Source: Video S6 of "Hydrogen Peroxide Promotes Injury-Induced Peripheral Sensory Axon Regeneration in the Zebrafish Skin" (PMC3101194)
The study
The authors cut peripheral branches of touch-sensing neurons in the skin of living, anaesthetised zebrafish larvae with a two-photon laser, with or without injury to nearby skin, film the axons, and test what hydrogen peroxide (H2O2) does to their behaviour.

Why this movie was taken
It is the test of added H2O2 without fin amputation. A Rohon-Beard (RB) neuron arbor in the caudal fin (white, GFP-labelled) is filmed after laser axotomy, with 3 mM H2O2 in the larval medium, added 1 h before the cut. The fin is not amputated. A title card comes first and gives 78-90 hours post-fertilization. Frames are maximum projections of confocal stacks (3 µm steps), taken every 30 min for 12 h. In frames labelled "Trajectories", red lines are the traced paths of axon tips, drawn by the authors. No scale bar or running clock is visible in the frames supplied; the exact cut site is not marked in them.

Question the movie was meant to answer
How do the branches of a severed sensory axon behave over 12 h in H2O2, and where do their tips go relative to the territory left by the cut branch?

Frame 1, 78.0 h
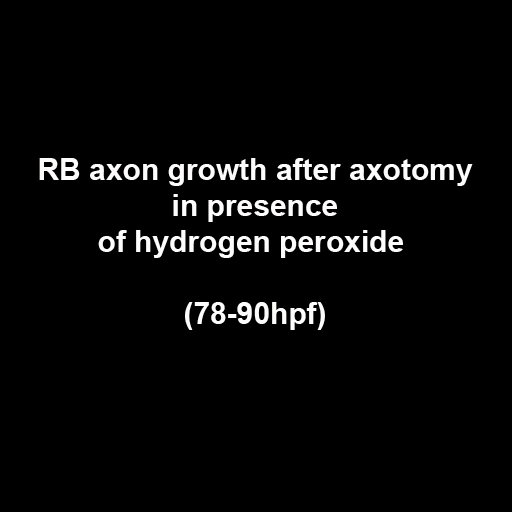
Rohon-Beard neurons are the larval zebrafish's first touch sensors in the trunk and tail. Their cell bodies sit in the dorsal spinal cord, and each sends a peripheral axon out to the skin, where it branches into free endings within the thin, two-layered epidermis. Keratinocytes surround these endings, and neighbouring arbors normally share out the skin through mutual repulsion, so that touch is covered with limited overlap. In other work, regrowth of these arbors after a cut has been poor by this age, with axons often avoiding the territory they lost, which suggests inhibitory cues in the skin or left by the degenerated branch. Wounded epidermis is also known to produce H2O2, partly through the oxidase Duox1, and this gradient draws in leukocytes.

The experiment asks whether H2O2 can substitute for skin injury in changing what a severed arbor does. Because the peroxide is in the bath, it probably reaches the fin broadly and offers little directional information, so any effect would more likely be permissive than guiding.

The opening frame is only a title card, giving 78-90 hpf; it shows no neuron, so the arbor's state after axotomy cannot yet be judged.

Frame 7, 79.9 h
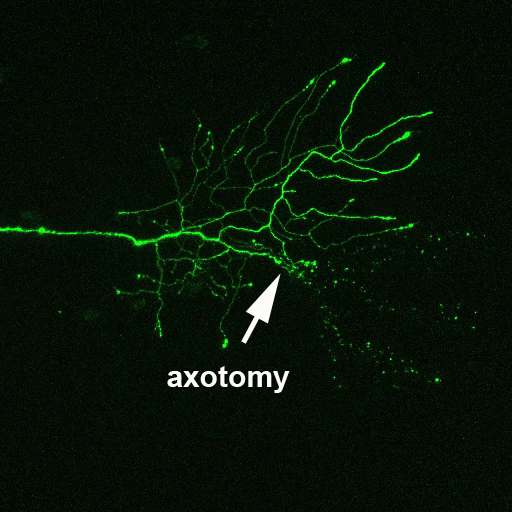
The severed part of the arbor has already fallen apart, while the part still joined to the cell body survives. Beyond the cut, which an arrow now marks, GFP persists only as beads, some still in rows along the paths of the lost branches. This is the picture of Wallerian degeneration: cut off from somatic supply of survival factors such as Nmnat2, an axon probably loses NAD+, admits calcium and has its cytoskeleton cut up by calpains. The fragmentation itself was not filmed here, and the debris awaits clearance; in other zebrafish work, epidermal cells engulf much of it.

The trunk axon and sibling branches remain continuous, so 3 mM H2O2 is not fragmenting the whole arbor. The stump ends in a beaded, swollen cluster, perhaps stalled transport cargo mixed with debris. Several spared tips are also swollen, but one time point cannot tell growth cones from retraction bulbs. The debris field defines the vacated territory, and spared branches border it on one side.

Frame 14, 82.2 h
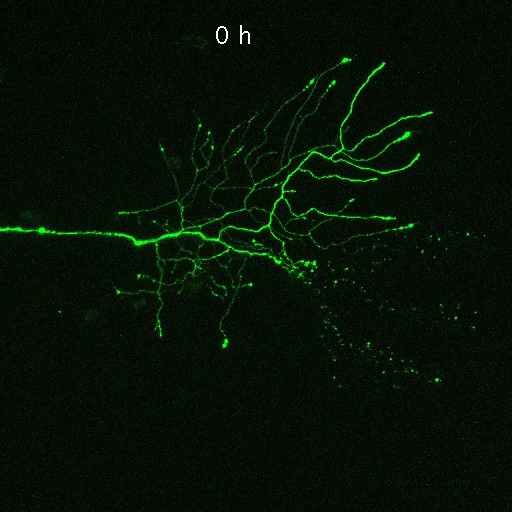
The arbor has not changed, because no biological time has passed: the frame's own clock reads 0 h, and every branch, swollen tip and debris bead matches the previous frame. The two frames are therefore one starting point, shown first with the cut marked and now without it.

This sharpens one inference. The severed branch had already fragmented when filming began, so 0 h cannot be the instant of the cut. In other zebrafish sensory axons, a cut branch stays intact for a lag of an hour to a few hours and then breaks up quickly [PMC3780720], so the neuron has probably spent at least about an hour injured, in peroxide. Its stump still shows no obvious outgrowth past the beaded cluster, and the vacated skin holds only debris. Any later growth by the stump or spared siblings can be measured against this baseline.

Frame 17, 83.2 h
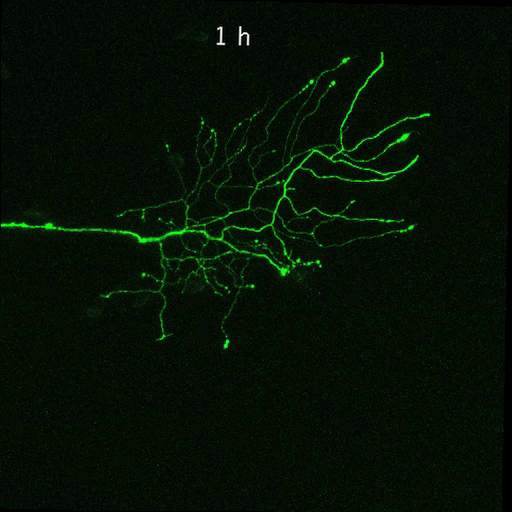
The skin has cleared nearly all the remains of the severed branch while the stump has rounded into a compact bulb and begun to move forward. Most of the scattered beads are gone within the first half hour, and almost none remain by about 1.5 h. Keratinocytes probably engulf them, as both layers of larval zebrafish epidermis do in other work [PMC8200473], and acidic phagosomes then quench GFP, so loss of signal need not mean complete digestion. The stump first seals into a bulb slightly behind its earlier beaded end, then advances by roughly two bulb widths along the path of the lost axon. The bulb could be resealed membrane with stalled cargo, but this advance suggests a growth cone assembling. A row of beads just distal to the stump outlasts the debris, so it is probably a living, beaded twig rather than remains.

Spared branches are already motile. A proximal branch lengthens away from the injury, a neighbouring forked tip spreads wider like an exploring growth cone, and a distal branch extends toward its sibling. This growth is not aimed at the lost territory, which remains empty of axons. Without an untreated arbor here, it cannot be credited to H2O2.

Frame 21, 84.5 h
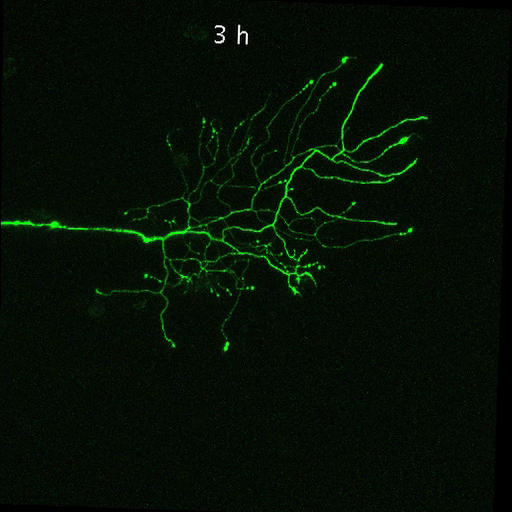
The severed axon has begun to regenerate: its stump converts the end bulb into a branched growing tip. Over roughly two hours by the movie's clock, the bulb first swells, then splits into two lobes that draw out into separate processes, with a shorter one between them. One process heads distally and curves among the positions of the nearest lost beads; the other turns off just short of them, on the proximal side of the vacated skin. This favours the growth-cone reading of the bulb over a sealed retraction bulb. Outgrowth follows debris clearance, the order reported for other zebrafish sensory axons [PMC3780720]. Locally stored membrane and newly invading microtubules probably supply it, but neither is labelled here.

A spared sibling beside the stump also puts out short twigs, and a bright new growing tip appears in the neighbouring plexus, so growth is not confined to the cut axon. Further proximally, the forked tip drops one arm and extends along the other, as if choosing a direction. Meanwhile, at least two distal tips shorten slightly, so the peroxide is not driving uniform extension. The new processes reach only the edge of the lost territory, too little to show whether they will reclaim it.

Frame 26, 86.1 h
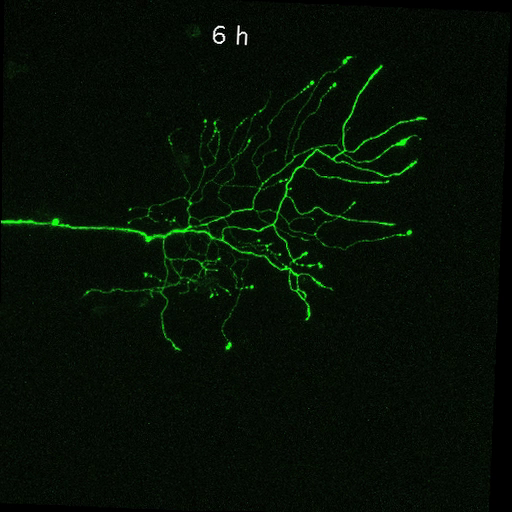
The regenerating axon now commits to sustained growth, but its longest process skirts the lost territory rather than invading it. Over about two and a half hours by the movie's clock, the swollen tip of the lobe that turned off thins into a drawn-out process. It lengthens until it touches the margin of the former bead field at about 5 h, then veers away and runs along the outside. In other work, trigeminal axons cut at this age avoided their former territory by stalling, skirting its edge or turning sharply [PMC2805760], so a local repellent is probably still acting despite peroxide. A second process runs beside it and appears to meet it, though a projection cannot distinguish contact from overlap. The other main process uncurls and extends distally, inside the near edge of the territory.

Spared branches also grow. The most proximal branch advances and then slows, and a bright tip from the neighbouring plexus reverses its course, grows proximally and crosses the next branch. The sibling beside the stump extends a curling twig that shortens again, while most distal tips barely move. Growth is thus shared by the injured axon and nearby spared branches, and no untreated arbor here tests what peroxide contributes. Most of the lost territory remains empty.

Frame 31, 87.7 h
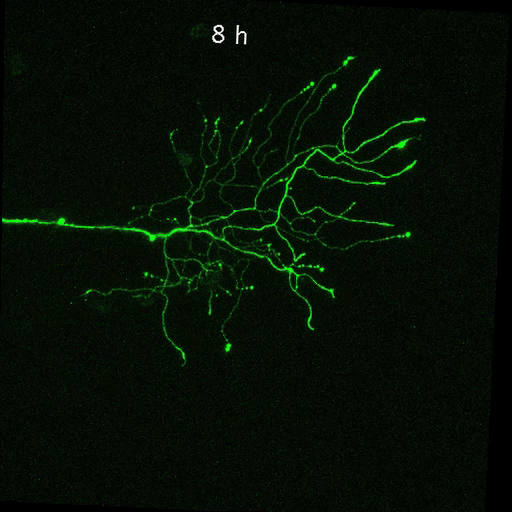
The regenerating axon switches from steady advance to pausing and sampling, and its one probe toward the lost territory does not last. Its leading process lengthens along the outside of the territory's margin within the first half hour. The tip then forks and throws out a thin side process that reaches the margin at about 7.5 h and is gone by the next frame, leaving a small hook and no further net gain. Such pauses probably reflect actin-driven protrusions testing keratinocyte surfaces before microtubules stabilise a new course; withdrawal at this edge fits local repulsion, though one probe cannot prove it. The companion shaft still reaches the leading process for most of this time and only begins to separate at its end. The stump's distal process barely lengthens, but its tip swells and bends further into the lost territory.

Spared branches are uneven. The once-forked proximal branch, stalled since about 4.5 h, extends again, and a twig of the neighbouring plexus lengthens sharply, then holds. The most proximal branch wavers with little gain. Most distal tips, and the nearby bulb-ended branch, stay put, so any peroxide effect would have to depend on the state of each tip. Much of the lost territory remains empty.

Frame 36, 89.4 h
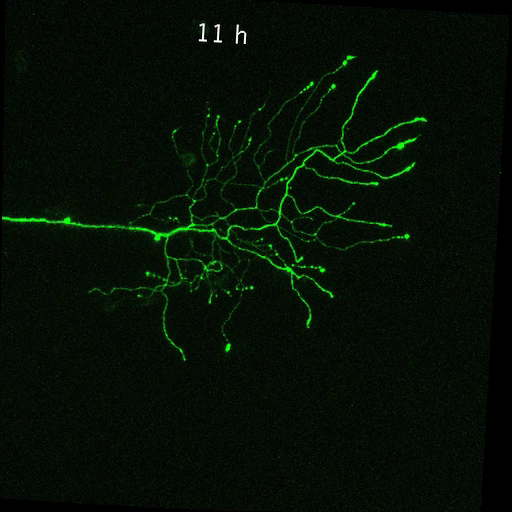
Regeneration has stalled: the cut axon holds the ground it gained but adds almost none over these two and a half hours by the movie's clock. Its leading process loses the small hook at its tip and keeps about the same length, while the distal process loses its swollen, bent end without extending. The companion shaft shortens step by step to a spur and then disappears, leaving one shaft to carry the leading process. The neuron is therefore consolidating one route and removing the duplicate. Microtubules probably now hold the remaining processes while protrusion at the tips has weakened.

The spared arbor is also turning growth into remodelling. In the neighbouring plexus, the twig that had lengthened sharply pulls back, while another curls into a closed loop, perhaps turned back by its siblings. The most proximal branch shortens slightly, the stump's sibling twig shortens, and the distal branch that had extended toward its sibling early on has shrunk back to about its starting length.

Peroxide in the bath is therefore not sustaining continuous growth, but declining peroxide, fading injury signals or local inhibition could each explain the pause. Much of the vacated skin remains uninnervated by this arbor.

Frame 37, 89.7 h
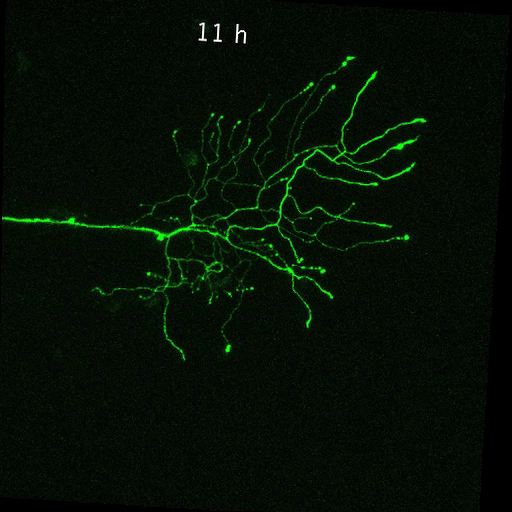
The regenerating axon remains paused, holding its ground without gaining more. The clock still reads 11 h, so this is at most a step or so of the 30-min sampling. Both main processes from the stump keep their length and course, and neither tip swells or forks as it did while advancing. Stabilised microtubules probably maintain these shafts while protrusion at the tips stays low, but a pause this short cannot be told from a final stop.

The spared arbor changes only at fine endings. The most proximal branch curls its tip into a tighter hook, a nearby twig bends, and the neighbouring plexus keeps its closed loop. Small offsets of the trunk and proximal branches together reflect tissue drift, not growth.

The intact shafts and lack of new beading argue against delayed peroxide-induced degeneration here. Much of the vacated skin is still without axons from this arbor, so reinnervation is partial at this stage.

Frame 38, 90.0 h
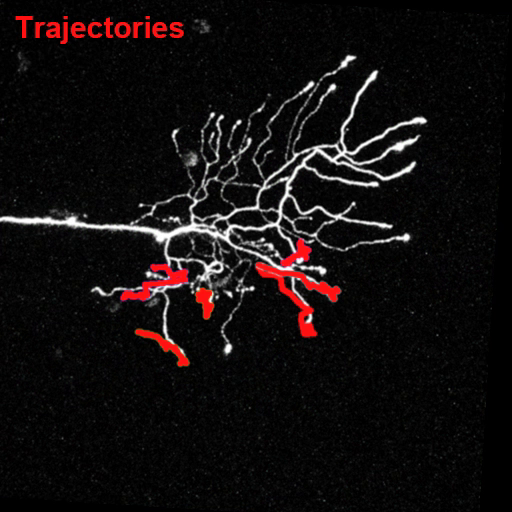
The arbor itself has not visibly changed since 11 h. The shafts and endings match, so this frame sums up the authors' tip tracks rather than showing further growth.

The regenerating axon left the longest tracks. Two share a course near the stump and then diverge. One continues distally and ends among the positions of the nearest lost beads; the other runs outside the lost territory's proximal margin and doubles back near its tip. That fits partial entry by one process and skirting by the other, probably with microtubules holding the gained shafts while actin-driven protrusions probed ahead. The stump's sibling and a plexus twig left short, tangled tracks, consistent with repeated extension and withdrawal. A longer track follows the plexus tip that grew proximally across its neighbour, and another follows the once-forked proximal branch.

Several tracks begin beside where the tips stood at 0 h, so tissue drift probably adds to their apparent length. Untracked tips need not have been still: the most proximal branch lengthened without a track reaching its tip. In peroxide, then, the cut axon re-entered only the near edge of its former territory. This is compatible with H2O2 permitting regrowth without amputation, but attributing it to H2O2 requires untreated axotomised arbors.

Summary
A Rohon-Beard neuron keeps its touch-sensing arbor by supplying every skin branch from its spinal cell body, so a cut branch dies distally while the joined stump can rebuild. By 0 h on the movie clock, the severed branch was already beads. Most disappeared within about half an hour, probably engulfed by keratinocytes, while the stump rounded into a bulb and then crept forward. By about 3 h this bulb had split into growing processes. By 6 h two were established, one running distally and one skirting the lost territory. Between 7 and 8 h the skirting tip forked, withdrew a side process and ended in a hook. By 11 h both processes held their length with little further gain, and a duplicate shaft had been removed. Actin-driven probing followed by microtubule stabilisation probably explains this sequence, but neither was labelled.

Spared branches also remodelled. Proximal ones lengthened, the most proximal shortening slightly at the end; a plexus tip grew proximally across its neighbour, and other twigs extended and retracted. Most distal tips stayed put, though one extended early and then shrank back. The intact arbor survived in peroxide without spreading degeneration.

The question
The severed axon regrew in H2O2, but its tips only partly re-entered the lost territory. The distal process ends among the positions of the nearest debris beads. The longer, turning process touched the debris field's margin at about 5 h, veered off and ran along the outside; its later side probe toward the field was withdrawn. The trajectory frame shows the same two diverging courses. Most of the territory stayed empty, and spared siblings bordering it did not fill it. Trigeminal axons cut at this age likewise regrow but skirt, stall at or turn from their former territory [PMC2805760], so avoidance probably persisted in part here.

The movie answers the descriptive question clearly for this arbor, but answers only partly whether H2O2 promotes regrowth. In the companion untreated axotomy (Video S2), no process extended into the emptied skin over a similar period, which supports a growth-promoting effect. That is one arbor against one, cut in different places and filmed from different stages of degeneration, and tissue drift affects the tracks here.

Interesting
1. Growth was regional. Proximal branches on the cut side of the trunk lengthened or remodelled, while most endings on the opposite side changed little. Injury signals might spread preferentially through nearby branches, or local skin might differ. Confidence: moderate for the pattern, low for the cause. Test: drift-corrected tracking of cut and uncut arbors, with and without peroxide, plus calcium imaging.

2. Similar bulbs had different fates. The stump's bulb produced processes, while a spared branch's bulb stayed essentially unchanged from 0 to 11 h. The latter may be a stable ending lacking dynamic microtubules. Confidence: high for the difference, low for the mechanism. Test: image EB3 comets and F-actin in both.

3. The proximal trunk shifted distally while most distal tips barely moved. Faint cells beside the proximal branches shifted the same way, so the axon may not simply have slid. The skin may have contracted, perhaps from peroxide, or the fin may have tilted or been unevenly aligned. Confidence: moderate for the shift, low for contraction. Test: track labelled keratinocyte membranes in three dimensions, with and without H2O2.

